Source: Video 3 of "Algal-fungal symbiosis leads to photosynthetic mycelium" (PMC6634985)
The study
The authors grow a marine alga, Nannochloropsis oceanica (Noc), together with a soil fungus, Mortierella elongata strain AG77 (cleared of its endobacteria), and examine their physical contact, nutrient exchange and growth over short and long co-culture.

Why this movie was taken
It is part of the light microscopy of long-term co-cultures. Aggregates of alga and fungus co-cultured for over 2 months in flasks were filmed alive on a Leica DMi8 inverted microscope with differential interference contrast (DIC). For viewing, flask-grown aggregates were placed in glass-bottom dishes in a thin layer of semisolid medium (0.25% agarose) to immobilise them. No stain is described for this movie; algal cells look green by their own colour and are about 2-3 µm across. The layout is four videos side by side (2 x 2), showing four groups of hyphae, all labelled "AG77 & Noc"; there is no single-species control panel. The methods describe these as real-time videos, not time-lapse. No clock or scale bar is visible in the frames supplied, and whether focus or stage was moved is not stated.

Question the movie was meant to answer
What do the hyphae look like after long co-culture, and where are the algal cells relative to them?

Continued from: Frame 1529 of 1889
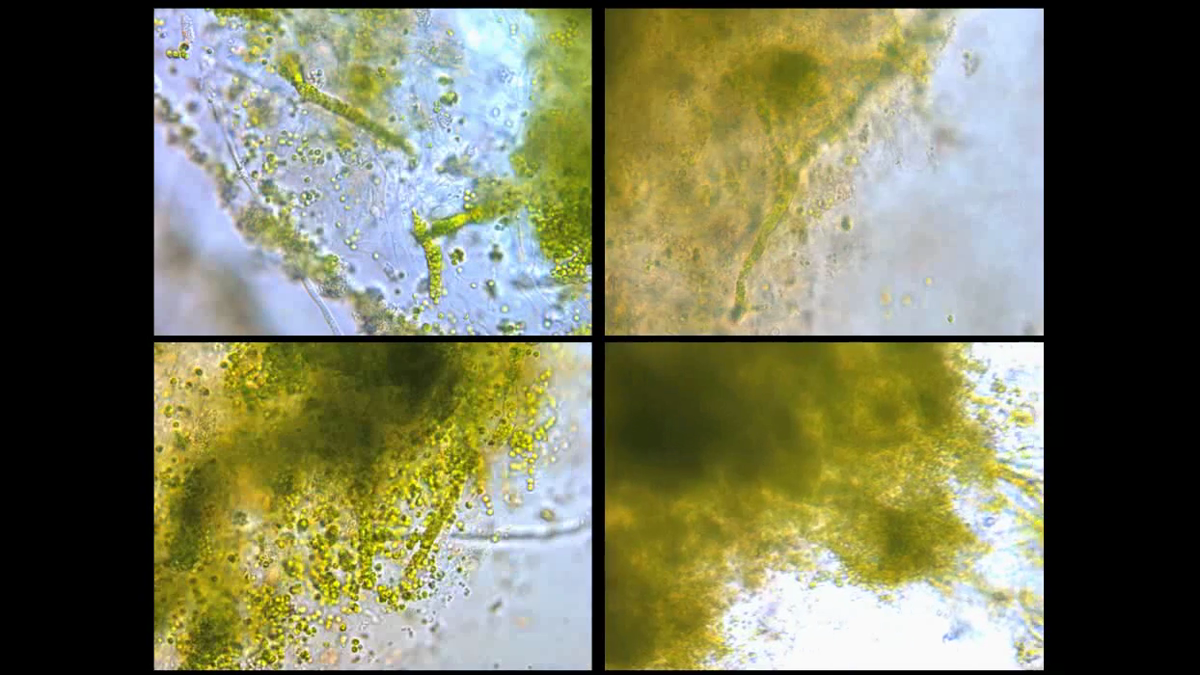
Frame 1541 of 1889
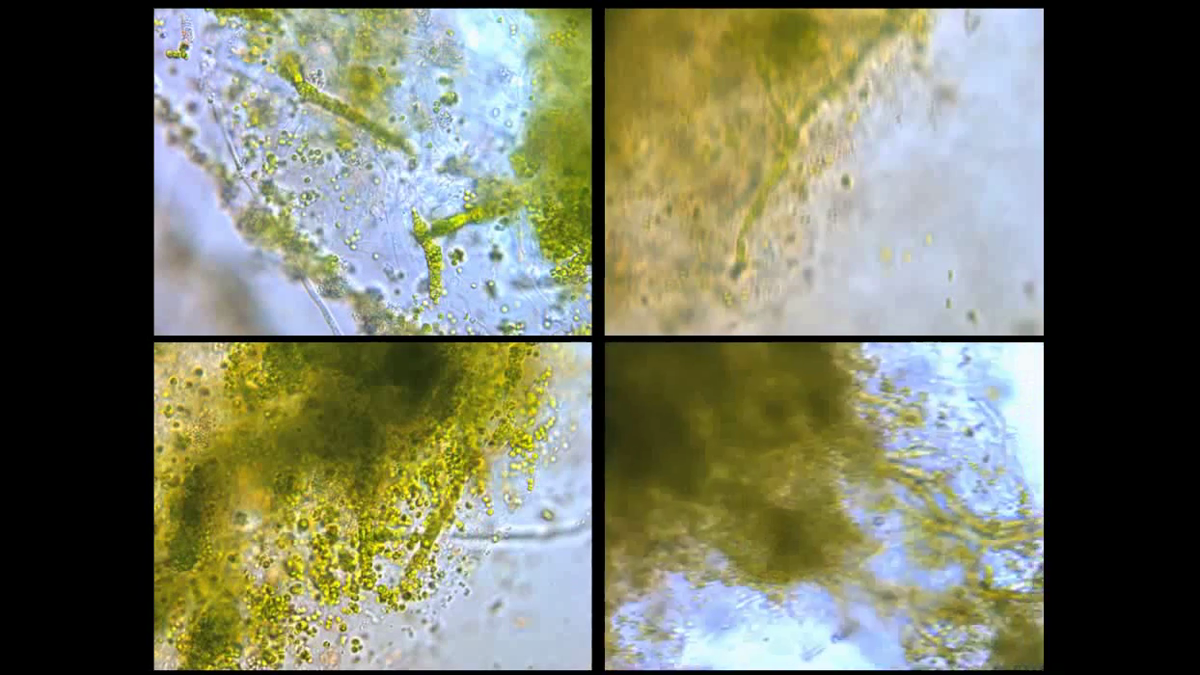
The aggregate did not visibly reorganise, but the fourth group now shows more of how the fungus links the dense mass to its margin. Several pigmented strands leave the edge of the mass close together, spread, and run toward the mesh, with clear gaps between them. Round algae lie separately just beside them. The curved filament at the margin, leading from near the outlying algal clump, looks pale here, but it is the one that appeared beaded before; its paleness comes with a different focal depth, so it cannot be counted as algae-free. This fits hyphae reaching out of the algal mass, though the direction of growth cannot be read from their layout. The abrupt darkening and partial recovery of the mass come from illumination or exposure, not pigment loss, and its sideways travel is the stage.

In the second group, stage movement carries the forked hypha and nearby granules together and smears them, so the split tip remains unsettled. The first and third groups' algae-filled strands and colourless hyphae hold their places. No growth, streaming or uptake is visible.

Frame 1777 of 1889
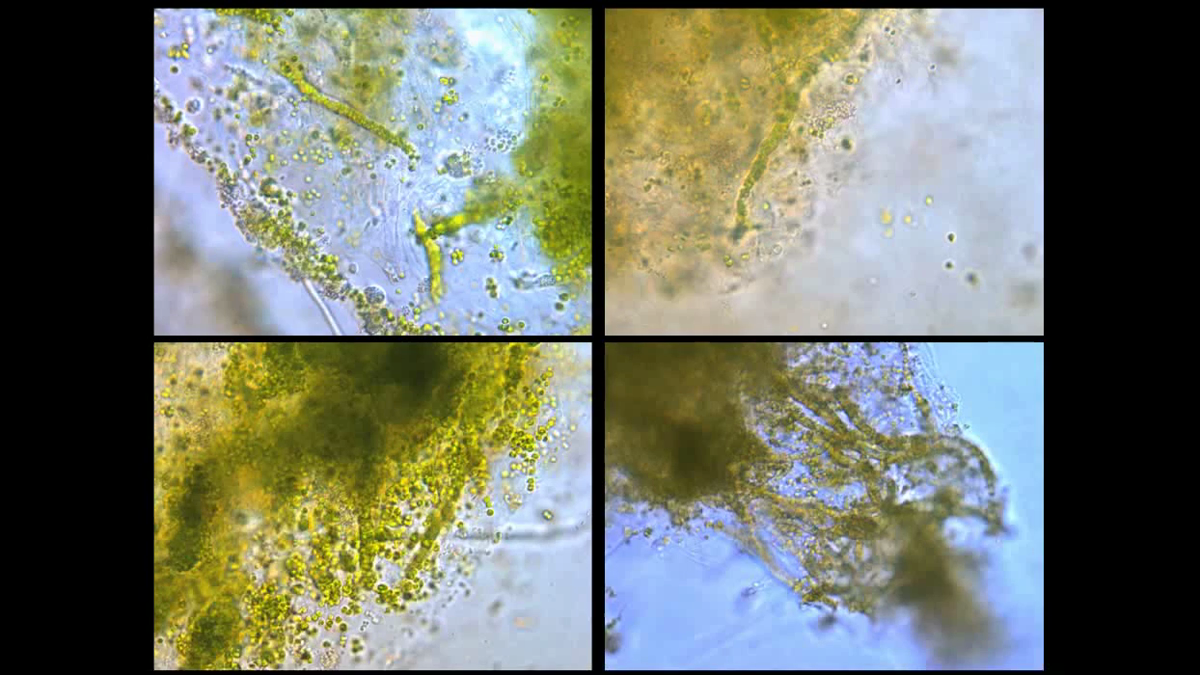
The aggregate keeps its structure, but at a new depth the fourth group shows the fungus bridging the dense algal mass and its outlying clump with a branching network. What had been a blurred gap resolves into several strands, most lined or filled with granular pigment, with separate round algae in the spaces between. Along the lower border a broad, paler strand has clear edges and only patchy pigment, so the load still differs among neighbours. Where strands cross, a coat of algae remains as possible as filling.

In the second group, pigmented bodies again lie closely set along the hypha almost to its dark, blunt end, supporting packing of algae there.

In the first group, the border band resolves into crowded individual algae among colourless granule clusters, with no enclosing tube, while a colourless, straight-walled hypha emerges from beneath it. Beside the band sits a pale, rounded body about three algal diameters across and full of fine granules; it could be a fungal spore, a protoplast or a tight granule cluster. The third group's pale hypha stays unpigmented. No growth, streaming or uptake is visible.

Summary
*Mortierella* hyphae and *Nannochloropsis* form dense, mixed aggregates after more than two months together. The fungus sends strands out of the algal masses. Some are filled with rounded, pigmented bodies of about algal size, while others are colourless, and algae also crowd between and against hyphae. Isotope tracing elsewhere in this study reports carbon and nitrogen exchange (PMC6634964); this movie does not measure exchange.

No clock is shown; at usual frame rates the footage lasts about a minute, and the screen is black from about frame 1800. The aggregates showed no growth, streaming, uptake or release, and almost every change came from stage travel, focus or illumination. The one exception is a cluster of colourless granules in the first group, which jiggled individually while algae and hyphae stayed still (frames 1 to 21). The first group showed a packed, swollen tip at frames 1 and 769. The second group's hypha was exposed from about frame 356 and looked filled almost to its end by 1529 and 1777. The third group showed a colourless hypha leaving dense algae by 1213. The fourth group's stage travelled into the mass by about 1113 and was back at the same mesh by about 1553, so its view at 1777 is not independent evidence.

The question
After long co-culture, some hyphae are pigmented tubes packed with rounded bodies, and others are thin and colourless. Algae lie free nearby, clustered around hyphae and, most probably, inside some of them. The movie answers partly: clearly for the mixed appearance and the outside algae, strongly but not conclusively for the inside ones. The best evidence is the packed tip with a smooth outline (frames 1, 473, 769), the spaced bodies between two sharp walls (621, 997) and the filled hyphae at 1529 and 1777. Colourless hyphae appear at 301, 1213 and 1777. Single focal planes cannot fully exclude a surface coat: short co-cultures show algae anchored to the outer hyphal wall (PMC6013958). The study's other experiments report algae inside hyphae that keep dividing and photosynthesising (PMC6634964). Without a fungus-alone panel the effect of co-culture cannot be judged here.

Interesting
1. Hyphae carry unequal loads: colourless tubes lie beside filled ones (frames 301, 1213, 1777). Entry may need a particular age, wall state or injury. I am fairly sure of the pattern, unsure of the cause. Wall and viability stains, with tracking of single hyphae through co-culture, would test it.

2. Filled hyphae are wide. The packed tip is about three algal diameters across and the second group's arm about two, against about one for colourless tubes (1, 301, 997, 1777); AG77 hyphae in short co-culture were described as under 2 µm (PMC6013958). Algae also cluster just beyond the tip. Algae might enter there, escape there, or multiply inside and stretch the hypha, or simply fit only wide hyphae. The widths are clear, the order of events a guess. Days-long confocal time-lapse with a labelled fungal wall and a DNA stain could distinguish these, and electron microscopy could show whether the fungal membrane encloses the algae.

3. Colourless clusters of small round bodies recur near the aggregates (1, 769, 1213). The first group's granules jiggle, so they are loose; those of the third group move no more than its algae, so the clusters may not all be the same thing. They could be lipid, in which this fungus is rich (PMC6013958), emptied algal walls, other fungal material or bacteria. Their presence is certain, their identity is not. Lipid, DNA and cellulose stains, with single-species controls, would separate these.

